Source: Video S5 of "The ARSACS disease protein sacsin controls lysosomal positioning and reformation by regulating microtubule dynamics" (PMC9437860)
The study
The authors remove or deplete sacsin, or the motor adapter JIP3, in HeLa cells and cultured neurons, and examine lysosomes and microtubules. JIP3 was already known as an adapter for microtubule-dependent organelle transport.

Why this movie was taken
It is the JIP3 knockdown condition, to be compared with a separate movie of neurons given a control shRNAmiR. Primary rat cortical neurons in culture were transduced with a lentivirus carrying an shRNAmiR against JIP3, and lysosomes were labelled live with LysoTracker, a dye that accumulates in acidic organelles. Single panel, one channel, shown in inverted grey, so dark means more LysoTracker signal. One frame per second; the printed clock (min:s) runs from 00:00 to 04:57. The file has 596 frames. Scale bar 10 µm.

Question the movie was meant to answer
How are LysoTracker-labelled lysosomes distributed in these neurons and their processes, and do they move over about 5 min, and if so how?

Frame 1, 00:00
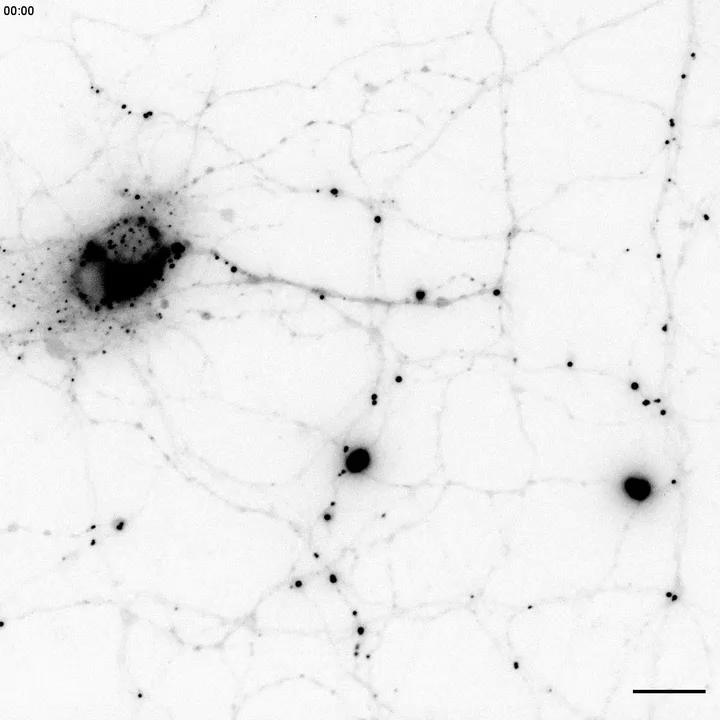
These cultured cortical neurons digest worn-out proteins and organelles in lysosomes, whose proton pumps keep them acidic enough to trap LysoTracker. Because degradation is concentrated near the cell body, axons normally send endosomes and maturing lysosomes back along microtubules with dynein, while kinesins carry others outward. JIP3 helps couple such cargo to these motors. In other work, neurons lacking JIP3 accumulate lysosomes in axonal swellings, so the movie asks where acidic organelles sit after JIP3 knockdown and whether they still travel.

At the start, one cell body holds a dense, saturated crescent of acidic organelles beside a paler rounded area, probably the nucleus, with separate puncta above or below it. Smaller puncta are scattered through the flat cytoplasm around it, which may partly belong to an underlying glial cell. The thin neurites carry sparse, mostly round lysosomes, singly or in small clusters, with long stretches nearly empty between them. Two acidic bodies about 3–4 µm across lie among the neurites, far wider than the processes. They could be swellings packed with unresolved lysosomes, as JIP3 loss would predict, but acidic debris or a dying cell is also possible. One frame cannot show which organelles move, and attributing this pattern to knockdown needs the control movie.

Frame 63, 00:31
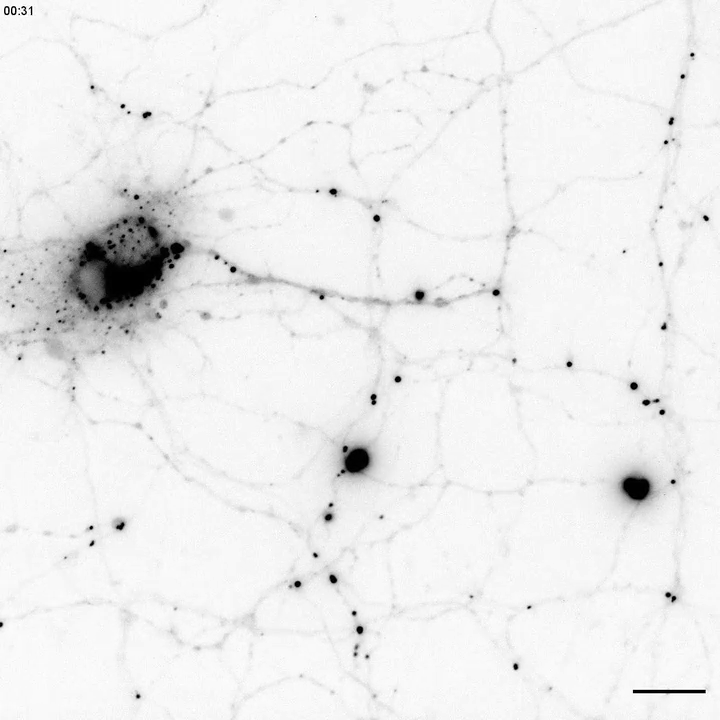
Motors still drive fast runs in these neurons, although most acidic organelles in the neurites stay parked. On the long neurite far from the cell body, one small lysosome sets off at about 00:04, covers roughly 4 µm in 6–8 s (about 0.6 µm/s) and then stops dead for the rest of the interval. That is a motor-driven run followed by capture or stalling, so the average over the whole interval would hide its speed. A larger neighbour steps about 1.3 µm the same way between about 00:24 and 00:30. This neurite's soma is out of view, so the direction cannot be called anterograde or retrograde.

Slower shifts occur elsewhere: a small lysosome in a process below the soma moves about 1 µm away from it, and a faint one between the two large bodies moves about 2 µm.

The pair above the central large body, the beads along the thick process and most clusters keep their spacing, probably tethered, detached from active motors or held by opposing ones. The somatic crescent and both large bodies lose a little of their dark rim together, as fading dye would produce. Low overall mobility fits JIP3 loss, but many neuronal lysosomes rest normally.

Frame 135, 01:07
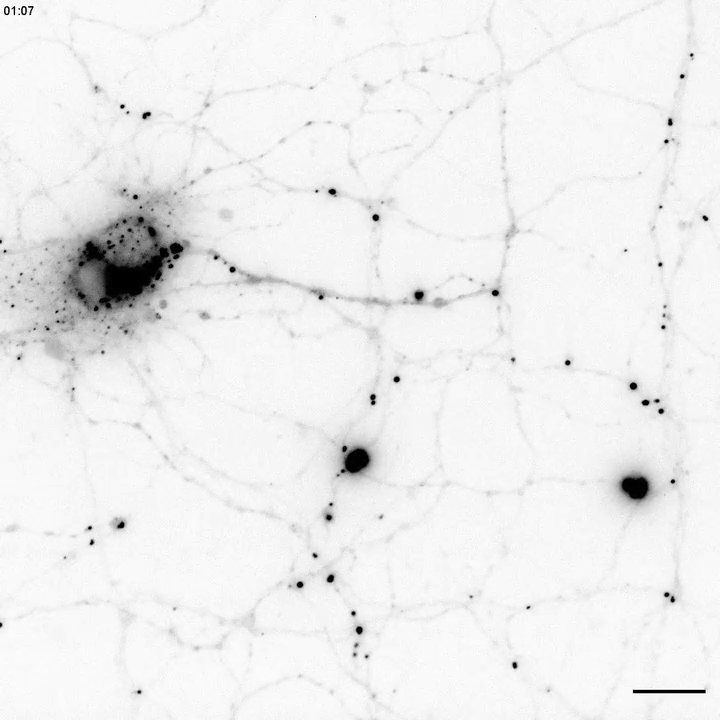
A small group of lysosomes breaks out of a cluster, so local motor pull persists while the larger organelles stay anchored. On the long far neurite, two small lysosomes leave the compact cluster from about 00:36, first together and then apart, and end about 1.7 and 3 µm from the lysosome that stays behind. They travel opposite to the run seen earlier on this neurite. In an axon, where microtubules share one polarity, that would need both kinesin and dynein; in a dendrite of mixed polarity, one motor type could do both.

Near the edge of the field beyond this neurite, another small organelle runs about 3 µm in 4 s (roughly 0.7 µm/s) from about 00:52 and leaves the view. A punctum in the neurite above the soma darts about within just over 1 µm and at times blurs or fades, as expected for a lysosome rattling in a small compartment and slipping in and out of focus.

Below the central large body, two lysosomes near a crossing draw about 0.6 µm closer, little more than jostling. The soma keeps its crescent, and the beads on its thick process and both large bodies hold their places, which fits long-lived anchoring. Residual JIP3 or other adapters may power the runs.

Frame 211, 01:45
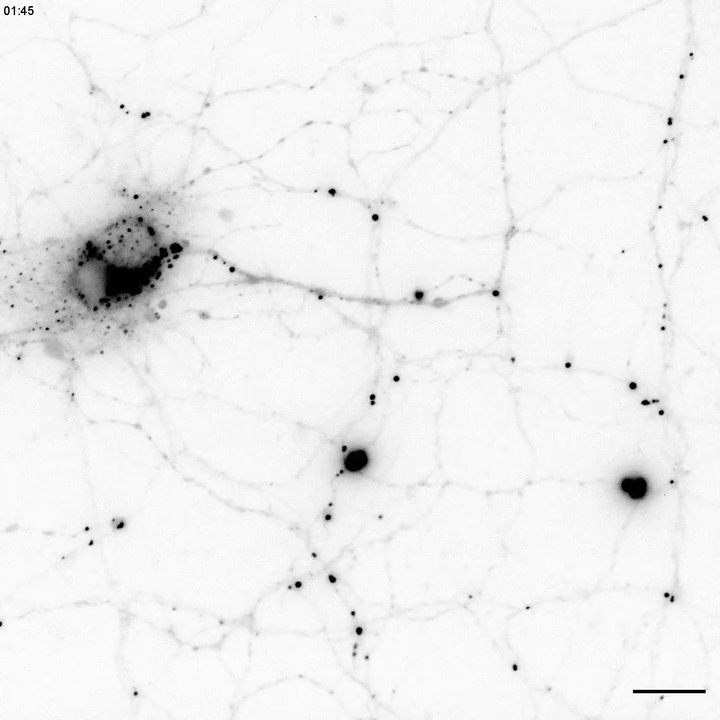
One small organelle makes brief fast runs and reverses, while most lysosomes in these JIP3-depleted neurites remain confined. A small lysosome comes back into view at about 01:09 near where one had left, covers about 3.5 µm in 5–6 s (roughly 0.7 µm/s), goes out and back by about 1.5 µm between 01:26 and 01:33, then parks. It is probably the same organelle. Such quick reversals fit alternating motor teams, not loss of motor activity.

Movements elsewhere look more like jostling. The two lysosomes near the neurite crossing, which earlier drew closer, have moved about 0.4 µm apart again, as a loose tether, brief opposing pulls or flexing of the neurite would allow. The two small lysosomes that left the far-neurite cluster shift by less than 1 µm. A lysosome below the soma steps about 0.6 µm farther from it.

In the neurite below the soma, across the lower part of the field, a lysosome gradually darkens in place from about 01:15 with no visible arrival, so it may be acidifying or coming into focus.

The pair just below the central large body and the beads on the thick process hold still. The crescent and both large bodies keep their places as their dark areas shrink together, which fading dye explains. Whether this immobility exceeds normal resting is still open.

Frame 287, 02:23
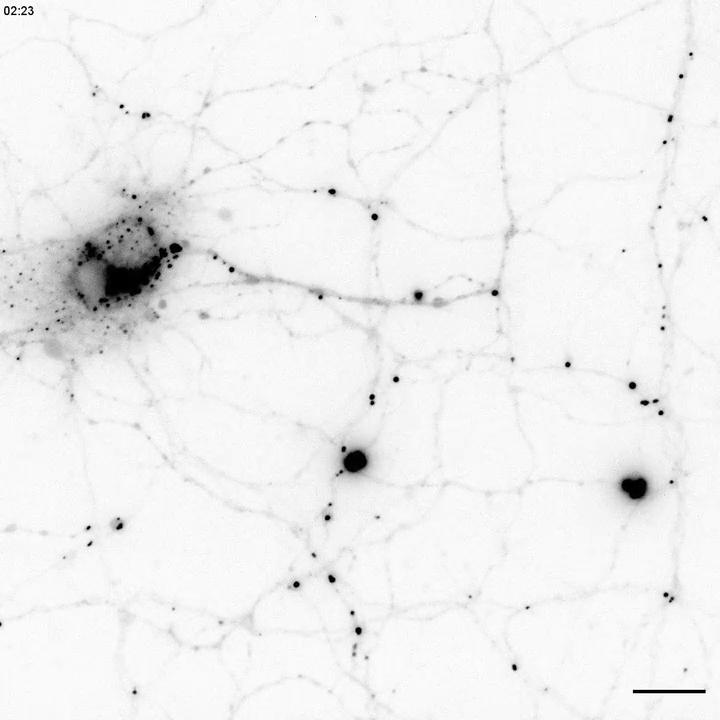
Fast transport again touches one small organelle, while the larger lysosomes hold station for another 38 s. Beyond the long far neurite, the lysosome that had parked after its quick reversals sets off again at about 01:55. It covers about 4.5 µm in 10 s, with a fast part near 0.6 µm/s, and then parks once more. The scale bar hides it for about 4 s, but no other candidate is nearby, so this is probably one organelle making stop-and-go runs. Its pauses are long compared with its runs.

The pair below the soma's thick process, the beads along that process and the two lysosomes near the crossing keep their spacing. The latter show no further reversal, so a tether or stalled motors explains them better than an interrupted run.

In the neurite above the soma, two small puncta replace a faint patch. One or two lysosomes have been rattling there within about a micrometre, so refocusing is likelier than delivery. In the far cluster, a small touching doublet looks single again, most likely by rocking into line, since its neighbours do not move.

The soma's crescent and both large bodies neither grow nor disperse, apart from the continuing loss of dark rim expected as dye fades.

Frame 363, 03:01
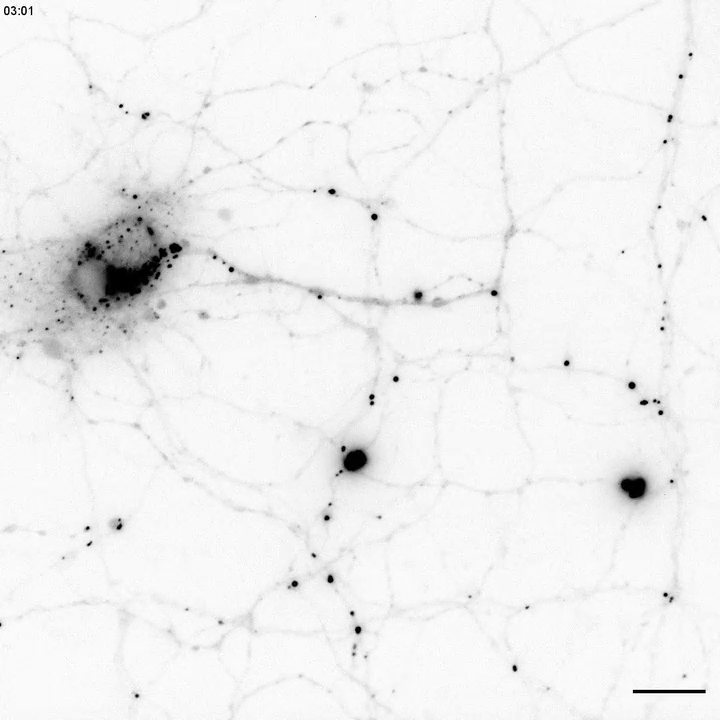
A short, fast run appears in the neurite that passes below the soma, then fades into a slow slide back. One small lysosome there stays put until about 02:31, covers about 2.5 µm in roughly 5 s (about 0.5 µm/s) toward the next lysosome, pauses, and slips back about 0.6 µm by 03:01. That is the speed of a motor-driven run, not tethered creeping; the slow return could be weak opposing pull or an elastic tether. The next lysosome does not move but continues to darken in place, as acidification or refocusing would produce.

In the neurite above the soma, one punctum is visible about 1 µm from the earlier two, which fits the rattling already seen there. On the far neurite, the outermost lysosome released from the cluster edges back toward it and then away again. The small touching doublet in the other cluster again resolves as two; because it has done so before and closed up, rocking is likelier than fission.

The beads on the soma's thick process and the pair beneath it stay parked. The somatic crescent and both large bodies show no net gain or loss beyond shared fading.

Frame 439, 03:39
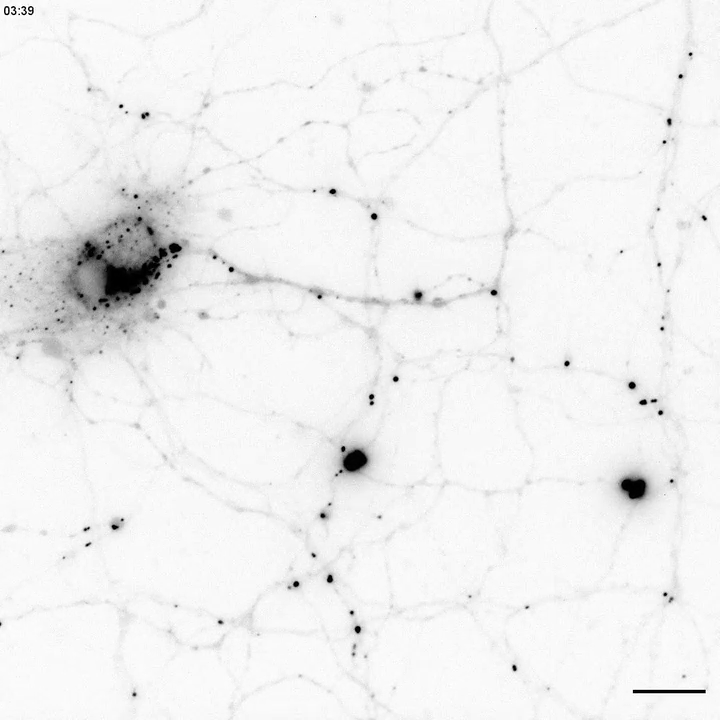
Motor pull on small lysosomes produces back-and-forth steps more than delivery. On the neurite below the soma, the small organelle that had run toward its larger neighbour goes back: it slips most of the way between about 03:10 and 03:16 and ends about 1.5 µm farther from the neighbour, near where it began. That reversal fits alternating dynein and kinesin pulls or a stretched tether. In the process beneath the soma, a lysosome jumps about 1 µm toward the cell body, falls back, and then travels about 2 µm toward it by 03:36, a net retreat of about 2.5 µm. The lysosome just below the central large body steps about 0.5 µm at about 03:04, then stays near its new place.

Some progress does last. On the long far neurite, the outermost lysosome released from the cluster creeps another 1.6 µm or so and now lies about 5 µm from the parked lysosome it left. Farther up, a touching pair slides about 0.6 µm along the neurite and turns, which hides its two parts and needs no fusion.

The somatic crescent, the beads on its thick process and both large bodies remain in place.

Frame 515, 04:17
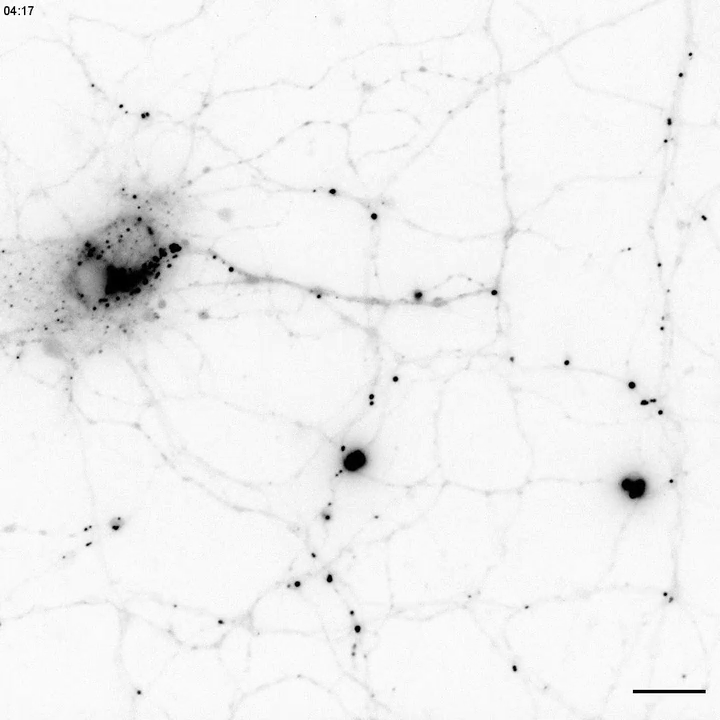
A lysosome parked since the start of the recording restarts and leaves the long far neurite, so long arrest does not mean its motors are lost. This small organelle, still since its first run, hops about 1 µm at 03:56, pauses for some 7 s, then covers 5–6 µm in about 9 s (roughly 0.6 µm/s). It turns off the neurite along a faint side process and halts less than 1 µm from a small isolated organelle, so the two together look elongated. The trigger is not visible; renewed motor engagement or release of a tether would both fit. The isolated organelle had already lost about two thirds of its signal between about 03:47 and 03:54, before the runner came near, through defocus or lost acidity.

The lysosome just below the central large body holds still, then moves about 0.4 µm at about 04:02, back to where it sat before its earlier step. Returning to the same place suggests hopping between two positions in a confined space.

Above the soma, two touching lysosomes separate slightly, more likely jostling than fission. The somatic crescent, the beads on its thick process and both large bodies stay put, with no visible net exchange between soma and neurites.

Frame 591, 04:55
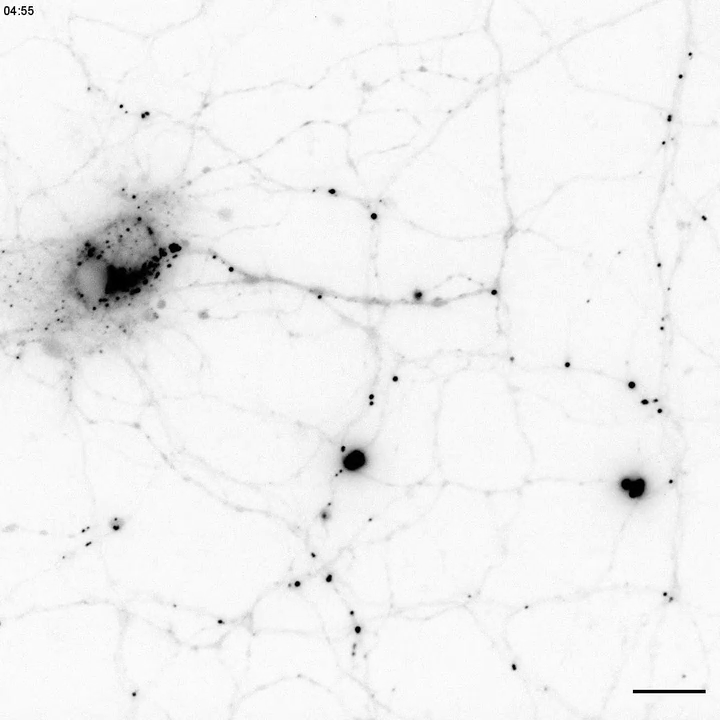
The runner continues past the isolated organelle, so directed transport survives over a long distance in at least one place. It pauses beside that organelle until about 04:22, overlaps it for roughly 10 s, and separates on the far side at about 04:34. It then keeps moving away from the long far neurite, with one short pause, and ends about 8 µm from the organelle it met. The final leg averages about 0.3 µm/s, and the whole trip since leaving its parking place is about 17 µm, as expected for motor-driven stop-and-go transport inside a process too thin or faint to see clearly. The organelle left behind stays within about a micrometre of its old place and regains some signal. Passing is the simplest reading because two organelles were distinct before they met; a swap of identity or brief exchange of contents cannot be excluded, and fission is not needed. Anterograde cannot be told from retrograde.

Elsewhere, small lysosomes shift by about 1 µm or less. The lysosome just below the central large body pales sharply from about 04:31. The somatic crescent, the beads on its thick process and both large bodies stay put. Microtubule tracks and motors can therefore still support a long run after JIP3 knockdown, perhaps through residual JIP3 or another adapter.

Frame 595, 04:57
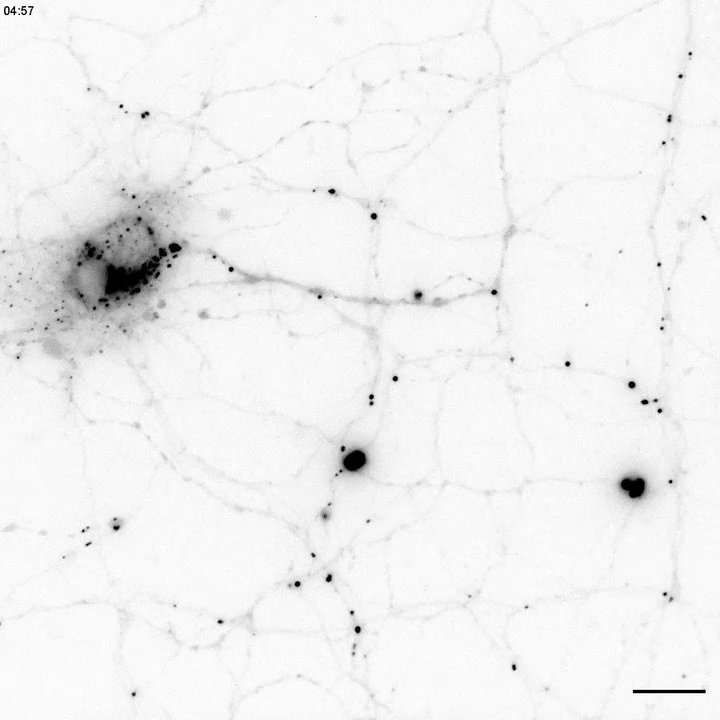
The one long runner probably keeps going to the end of the recording. In these last 2 s, the small lysosome that passed the isolated organelle shifts about another 0.5 µm in the same direction, near 0.25 µm/s, close to the average of its final leg, which suggests its motors are still engaged. So small a step is only slightly above frame-to-frame uncertainty. A small punctum below the central large body shifts slightly too, too little to tell motor pull from jostling.

Everything else holds: the somatic crescent, the beads on its thick process, the paired lysosomes and both large bodies stay put. Over nearly 5 min, then, these JIP3-depleted neurons keep most visible lysosomes parked in the soma and in sparse neurite clusters. A few small ones make brief runs at ordinary motor speeds, reverse, or rattle in place. In zebrafish axons lacking Jip3, retrograde lysosome runs also become fewer while their speed and length change little [PMC3585007], so the defect may lie in attaching cargo to motors more than in motor stepping. Far more neurite lysosomes travel in the study's control-shRNA movie. That comparison fits weakened motor coupling, but one field of each cannot prove that JIP3 loss causes the difference.

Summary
Neurons digest worn-out material in acidic lysosomes, which dynein and kinesin carry along microtubules with adapters such as JIP3. In this JIP3-knockdown culture, lysosomes crowd beside the probable nucleus in one soma, while neurites carry sparse single lysosomes and small clusters, plus two acidic bodies 3–4 µm across. Most neurite lysosomes stayed parked from 00:00 to 04:57, probably tethered or uncoupled from active motors.

A few small organelles made brief runs at about 0.5–0.7 µm/s between long pauses. One on the long far neurite ran about 4 µm from 00:04 and then sat still for nearly 4 min. It restarted at 03:56, turned into a faint side process, passed an isolated organelle at about 04:24–04:34 and was still moving at the end, some 17 µm on. Small lysosomes broke out of a cluster from 00:36. Another near the field edge ran and reversed between 00:52 and 02:05, and one below the soma ran out at 02:31 and returned by 03:16.

The dark areas of the soma and both large bodies shrink together, as fading dye would cause, so separate lysosomes become easier to see without having moved.

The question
Frames at 00:00 and 04:57 show the same distribution: a dense somatic cluster, sparse neurite lysosomes and two large acidic bodies. Most neurite lysosomes barely move over 5 min. A minority jostle by about 0.5–2 µm or run a few micrometres, often reversing, and one travels far. In any minute, about 1 in 100 trackable puncta outside the soma ranges over more than 2 µm, against roughly 1 in 7 in distal neurites of the study's control-shRNA movie. Fewer runs at ordinary speed fit poorer attachment of lysosomes to motors, as reported in zebrafish axons lacking Jip3 [PMC3585007]. Axons and dendrites are not identified, so direction is unknown. With one field per condition, and different cell density and magnification, the difference supports reduced motility but cannot prove that JIP3 loss caused it.

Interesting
1. The far large body looks oval at 00:00, indented by 01:07 and lobed by 04:57. Both large bodies lose a similar share of their dark area over this time, so fading has probably unmasked lobes that were already there. It may be a swelling packed with several lysosomes, or a dying cell fragment. My confidence that it is a cluster is moderate. LAMP1 and membrane labelling with z-stacks, then electron microscopy, would tell.

2. A pale rounded compartment, near the paired lysosomes below the soma, holds dark puncta that rearrange. A small one appears at its rim by 01:45 and moves along it, while the main dark mass shifts across between about 03:00 and 03:40. It could be a neurite swelling trapping mobile lysosomes, or one enlarged organelle with acidic contents. My confidence is moderate. A cytosolic fill plus LAMP1 would separate these.

3. Two lysosomes pale much faster than the field. The isolated one beside the far neurite loses about two thirds of its signal around 03:47–03:54 and partly recovers after the runner passes. The one below the central large body, which hops inside a pale halo, pales sharply from about 04:31. They may have lost acidity, leaked or left focus, and the recovery could be refocusing or exchange with the runner. My confidence in the cause is low. A ratiometric pH probe with LAMP1, plus a galectin-3 damage reporter, could test this.

